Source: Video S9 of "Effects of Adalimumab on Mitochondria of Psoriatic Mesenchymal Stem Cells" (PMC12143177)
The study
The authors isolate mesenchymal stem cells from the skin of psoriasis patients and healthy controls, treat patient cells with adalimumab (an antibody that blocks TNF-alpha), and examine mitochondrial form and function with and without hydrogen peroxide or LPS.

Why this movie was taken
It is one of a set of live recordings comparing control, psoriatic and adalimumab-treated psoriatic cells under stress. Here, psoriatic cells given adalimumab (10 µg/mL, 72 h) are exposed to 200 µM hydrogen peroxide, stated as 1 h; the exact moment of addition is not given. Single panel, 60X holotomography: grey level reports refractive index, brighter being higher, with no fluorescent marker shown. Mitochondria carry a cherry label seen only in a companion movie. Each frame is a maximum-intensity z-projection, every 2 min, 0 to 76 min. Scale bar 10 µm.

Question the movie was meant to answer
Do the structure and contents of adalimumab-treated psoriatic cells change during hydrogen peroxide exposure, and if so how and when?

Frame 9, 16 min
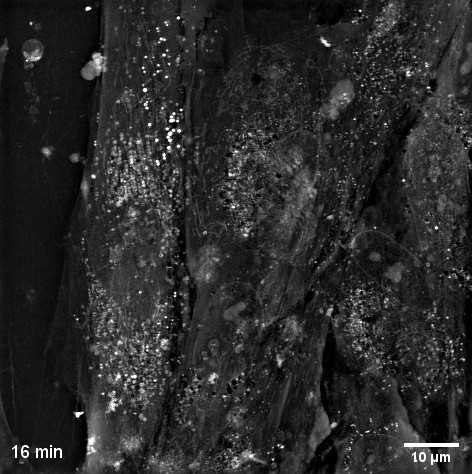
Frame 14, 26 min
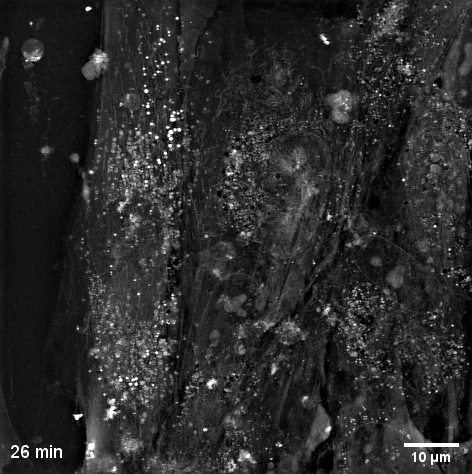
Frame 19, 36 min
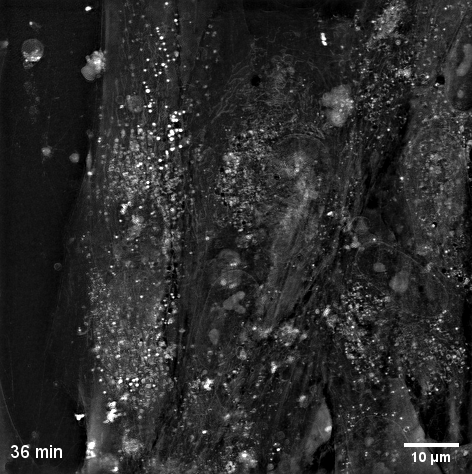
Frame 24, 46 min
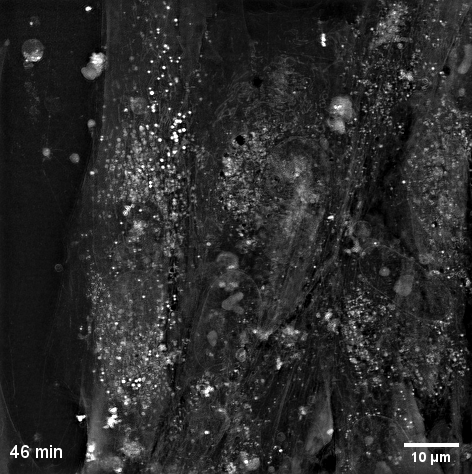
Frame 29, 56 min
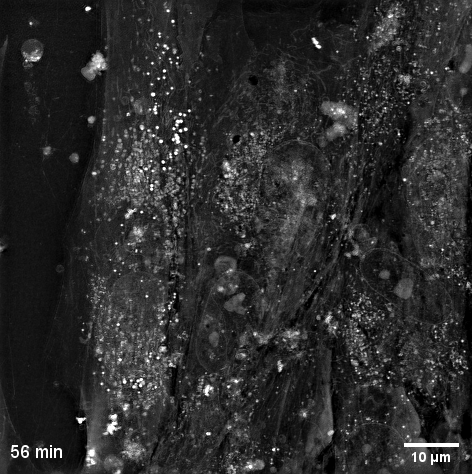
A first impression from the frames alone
A pale body travels along the cell's free edge, then rounds up and fades. Frames: a pale body on this edge is displaced at 16 min and stays nearly in place to about 26 min. It then lengthens into a spindle hugging the margin and moves along it toward the lobed edge body. At 42 min it is hook-shaped, and at 44 min a rounded body sits at the far end. It stays there until about 60 min and is nearly gone by 64 min. From the scale bar the path is roughly 12 µm between 26 and 44 min, or about 0.7 µm/min, while nearby substrate-bound bodies stay put. Inference: this could be a lateral ruffle or membrane thickening carried by cortical actin flow that pinches into a bleb or is resorbed, or a loose fragment rolling along the edge. The notes do not describe it. The sequence from spindle to hook to sphere argues for membrane remodelling, but a single body has not been proved because a small second blob appears ahead of the spindle at 38-40 min.

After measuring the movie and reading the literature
A small body shifts along a cell's edge
In one event in one film of patient stem cells, a body about 3 micrometres long glides along a cell's edge, thins into a thread while a ball forms further on, and the ball later empties toward the same direction, but the film cannot tell whether it is a loose cell fragment or a swelling on a thin fibre.

What cannot be settled comes first: these are maximum projections every 2 min, so detachment from the cell, the source of force and any effect of peroxide or drug are untested. The account below rests on one event in one movie.

A pale spindle, about 3.1 x 1.5 µm, lies on the free margin of the gap-bordering cell from the first frame. The jump at 16 min is partly instrumental, since the whole field shifts between frames 8 and 9. After registration about 3 µm of real advance remains. The body slips back about 1.6 µm, then turns forward and covers 12.4 µm between 26 and 44 min, 0.69 µm/min, as the reader estimated.

How it travels is the addition. A ragged protrusion at its front swings into the gap and touches the debris sphere at 16-30 min. From 34 min a looped tip appears ahead, and the spindle thins as the far end fills: 5223 to 514 behind, 117 to 5444 ahead by 46 min (same trend). A continuous thread is resolved at 34, 42 and 46 min but not at 36-40 or 44 min. The second blob is therefore most simply the leading end of the same object. The 1.4 µm sphere rests about 15 min; at 62 min a thread reaches forward, beads run up that line, and the sphere empties. So it does not merely fade in place, but only a third of its signal is recovered.

Evidence against a perfect transfer: the sphere carries about a fifth less signal than the spindle, or half by the tracker. Projected brightness is not mass.

Cortical flow fits poorly with the reversal and the sphere standing off the edge; rolling debris fits poorly with the thread. A crawling fragment or vesicle (about 40%) and a swelling moving on a thin process (about 35%) remain close. The body shows no cherry excess in 12 of 12 frames, although transfection is partial; a mitochondrion overlapping it early stays behind.

The full step recurs in 0 of 4 other label-free movies. One (S7) has a tracked edge-gliding spindle, S5 has larger ones by eye, S1 none and S11 only a tumbling body in sampled frames. The paper reports none of this. The nearest work shows large vesicles moving on neurons, some independently. What is left as new is the stepping mode, seen once.

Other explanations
(a) Ruffle or thickening of the bordering cell carried by cortical flow, then bleb (reader's first idea), about 12%. For: starts against the margin. Against: reverses, and later stands off the margin as the edge recedes.
(b) Loose debris rolled along, about 8%. For: debris drifts through the field at 8, 58, 62, 64 and 76 min. Against: shape cycle and thread, and one corridor held for 68 min.
(c) Two unrelated bodies, one leaving and one arriving, about 5%. For: link unresolved at 36-40 and 44 min. Against: reciprocal signals and the clear thread at 42 min.
(d) Stage shift: explains part of the 16 min displacement only; later per-step drift of the reference is mostly under 0.5 px.
(e) Bulge carrying a labelled mitochondrion: overlap at 0-12 min, but the mitochondrion stays when the body moves.
(a)-(c) and the two natures in the best explanation share 100%.

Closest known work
Nearest: PMC8275823 (opened, passages): large astrocyte vesicles move along neuron surfaces, stop-and-go, some bidirectional, 0.011-0.412 µm/s; a minority move independently; some contain actin; earlier work is cited on vesicles that round up from elongated forms and stretch out protrusions. Same: extracellular-looking body on a cell, reversals, shape change. Differs: neurons, vesicles placed by optical tweezers, mean speed about ten times ours (0.0115 µm/s). Left as new: the apparent pour-through-a-thread step, in mesenchymal cells, one event.
PMC11710774 (opened, abstract): large vesicles may be carried passively or move autonomously when containing actin and ATP.
PMC9926842 (opened, passages): human mesenchymal cells make migrasomes on retraction fibres; spheres on fibres, but no travel described in the passages read.
PMC9806176 (opened, passages): mitochondria move within nanotubes between urothelial cells.
PMC4552846, PMC12341899 (search entries only): experimentally made anucleate fragments bleb or migrate.

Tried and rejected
Threshold tracker contaminated by a granule near y 170 (frames 11, 16-19) and by the lobed body after frame 34; those values not used. Strict signal conservation: not upheld (about a fifth lost, or half by the tracker). Continuous link throughout transfer: not upheld (3 of 7 frames); the simple share of ridge rows is a poor test, since 63-74% pass after the body has left. Standing fibre behind the body: weak ridge only (+10 levels at 46 min), inconclusive. Cherry: no excess, but not proof of absence. Mitochondrion overlap at 0-12 min: projection. Link of motion to peroxide: rejected, the body already shifts before the stage shift and addition time is unknown. Treatment comparison: rejected, one event. Frame 30 sums excluded because debris crosses the segment.

